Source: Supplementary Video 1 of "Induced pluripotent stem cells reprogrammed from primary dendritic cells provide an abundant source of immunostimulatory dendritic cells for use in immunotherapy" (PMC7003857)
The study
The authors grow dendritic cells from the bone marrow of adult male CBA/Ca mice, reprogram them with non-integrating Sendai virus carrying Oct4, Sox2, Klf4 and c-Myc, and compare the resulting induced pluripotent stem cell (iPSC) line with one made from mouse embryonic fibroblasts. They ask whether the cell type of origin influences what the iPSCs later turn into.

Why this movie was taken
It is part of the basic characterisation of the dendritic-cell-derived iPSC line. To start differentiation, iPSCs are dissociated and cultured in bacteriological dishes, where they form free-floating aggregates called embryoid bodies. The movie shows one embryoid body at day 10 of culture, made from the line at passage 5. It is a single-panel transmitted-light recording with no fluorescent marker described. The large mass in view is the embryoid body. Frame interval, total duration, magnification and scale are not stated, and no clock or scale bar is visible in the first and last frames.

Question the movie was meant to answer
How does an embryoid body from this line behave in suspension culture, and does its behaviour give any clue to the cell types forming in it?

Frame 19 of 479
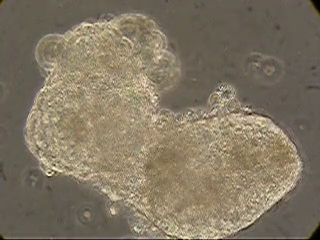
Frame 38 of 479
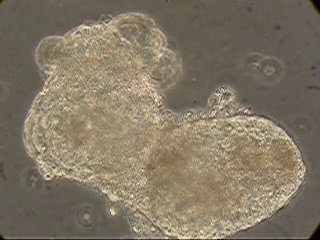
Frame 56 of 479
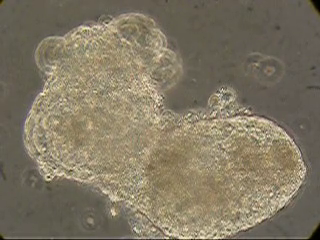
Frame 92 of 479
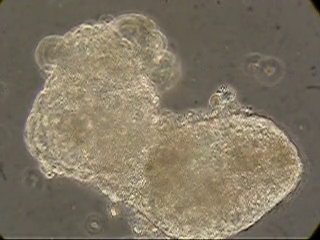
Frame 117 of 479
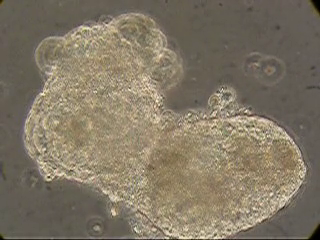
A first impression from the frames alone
Excitation or strain crosses the waist in the same direction, with a delay, in all seven beats. Seen: the smooth-rimmed lobe starts pulling and starts releasing before the cyst-bearing lobe in every beat. The lag is one to two frames within a pull of about four frames. In no beat does the cyst-bearing lobe lead or fail to follow. Its edge above the waist moves toward its own outer flank, away from the leading lobe, while the waist keeps its length. Inference: simple dragging would not move that edge this way, so both lobes probably shorten actively, with the trigger in or near the smooth-rimmed lobe. If two aggregates fused, one may have captured the other electrically across a narrow bridge. A stretch-triggered response or squeezing of passive tissue remains possible. The background describes no two-site sequence.

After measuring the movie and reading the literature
Two lobes beat in fixed order
In 7 of 7 beats of one two-lobed mouse stem-cell aggregate, the smooth lobe shortens first and the cyst-bearing lobe shortens about one and a half video frames later, probably by contracting itself, though what carries the signal was not tested.

The experiments that would prove how one lobe triggers the other (calcium imaging with motion stopped, gap-junction block, cutting the waist) cannot be done on this movie. What can be shown is order. In 7 of 7 beats of this one embryoid body the smooth lobe shortens first and the cyst-bearing lobe follows, 1.55 frames later at half-rise (SD 0.15). The order survives every choice of region, with a least favourable lag of 0.56-1.35 frames. Displacement gives a smaller lag, 0.95 frame. Simultaneous synthetic motion gives zero lag, and the delay persists at matched image rows, so tracking and camera read-out do not explain it. Release is less orderly: the cyst-bearing lobe relaxes later in 6 of 7 beats by strain, and part of it relaxes earlier by displacement in 4 of 7.

The follower is probably contracting rather than being dragged. It shortens along a constant axis, even its part farthest from the waist shortens by 1.7-2.0%, and its edge above the waist moves away from the leader. It also starts late: it lies below a passive viscoelastic prediction in 7 of 7 beats, although beat 1 is a weak case (21.6% against 37.7%). I put active contraction at 80%.

Several measurements hold the claim back. Which lobe shortens more depends on the region chosen. Within the follower, the far part is slightly earlier in strain than the near part in 7 of 7 beats, so a wave spreading out from the waist is not seen; a third source feeding both lobes remains possible. Tilt or folding is not excluded: the lobe rotates by about 1.4 degrees, and perpendicular strain is positive for the whole lobe but negative in its outer and top parts.

The route is untested. Electrical conduction across the waist is the ordinary explanation (55%); stretch-triggered contraction is an alternative. The pacemaker's place and any fusion of two aggregates are inference.

The source paper reports rhythmic contraction in about 34% of early-passage embryoid bodies. The text passages read, Figures 1 and 3-6 and the supplement give no two-site timing. The nearest work opened, on fused cardiac spheroids, already shows ordered activation with a step delay across non-muscle tissue; delay across fibroblasts is known in embryonic mouse cells too. What is left as new is one spontaneous, unlabelled example: here, 'whole' contraction is two regions shortening in sequence. It is repeatable across beats but rests on one specimen.

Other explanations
1) Out-of-plane tilt or folding of the left lobe, 10%. For: it rotates 1.3-1.5 degrees in plane, convergence is banded near x=140, sharpness falls in 4 of 6 beats measured (0.86-1.03), though it falls in 6 of 6 in the right lobe too. Against: perpendicular extension of 0.5-0.7% in 7 of 7 beats (15-34% of the shortening), which pure tilt would not give. But in the outer and top sub-regions the perpendicular strain is negative in 7 of 7, so this test is mixed.
2) Passive drag or viscoelastic deformation, 8%. For: both outer ends approach each other. Against: the edge above the waist moves away from the leader, and the left lobe is below the passive prediction in 7 of 7. A passive follower with its own delay was not excluded by shape alone.
3) Stretch-triggered active contraction, 13%. Mechanical entrainment of spheroids is published (PMC8313529). The movie cannot separate it from electrical coupling.
4) A third source, off-frame or out of focus, reaching both lobes by different paths, 12%. For: the far part of the left lobe does not lag the near part. Untested.
5) Camera or tracker artefact, 2%. Against: synthetic controls, matched rows, 12 masks.
6) Two independent rhythms: rejected; the lag stays within 1.30-1.68 frames while six intervals vary from 68 to 77.

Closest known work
PMC5929561 (opened in part) is nearest: fused cardiac spheroids conduct within 20 ms when all are myocyte, with a step delay of 102.2 +/- 27.4 ms across a fibroblast spheroid against 5.9 +/- 1.4 ms across a myocyte spheroid. Same: joined aggregates activated in order, with a delay. Differs: assembled on purpose, stimulated, voltage mapped. What is left as new here is only a spontaneous, label-free example of ordered shortening in one unpurified iPSC embryoid body.
PMC3123623 (opened in part): two embryonic mouse cardiomyocytes joined by fibroblasts; delay under 0.1 ms directly, 11 ms across two fibroblasts. Same: delay across a non-muscle bridge. Differs: single cells on a chip.
PMC8313529 (opened in part): two human cardiac spheroids without contact synchronise through a mechanical probe; cites older work on two contacting clusters. Differs: no tissue bridge.
PMC8633008 (opened in part): video analysis of beating mouse embryoid bodies; rate and force, no propagation in the passages read.
PMC8178324 (listed, not opened): synchronised intervals in cardiomyocyte clusters. PMC6864514 (listed, not opened): engineered pacemaker spheroids.

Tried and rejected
Rolling shutter: rejected by matched rows and a simulated bound. Leakage from rigid rotation: 0.13% false strain. Dependence on lobe mask: order holds for all pairings, but the claim that the follower shortens more does not and was dropped. Strain wave through the left lobe away from the waist: not found. First-order passive following: worse than with dead time in 7 of 7. Beat-by-beat growth of delay: in strain only, absent in displacement, so dropped. Release order as equal evidence: not upheld. Pure tilt: perpendicular-strain test mixed. Fine divergence maps: too noisy. Speed not calculated: frame rate and scale unstated.

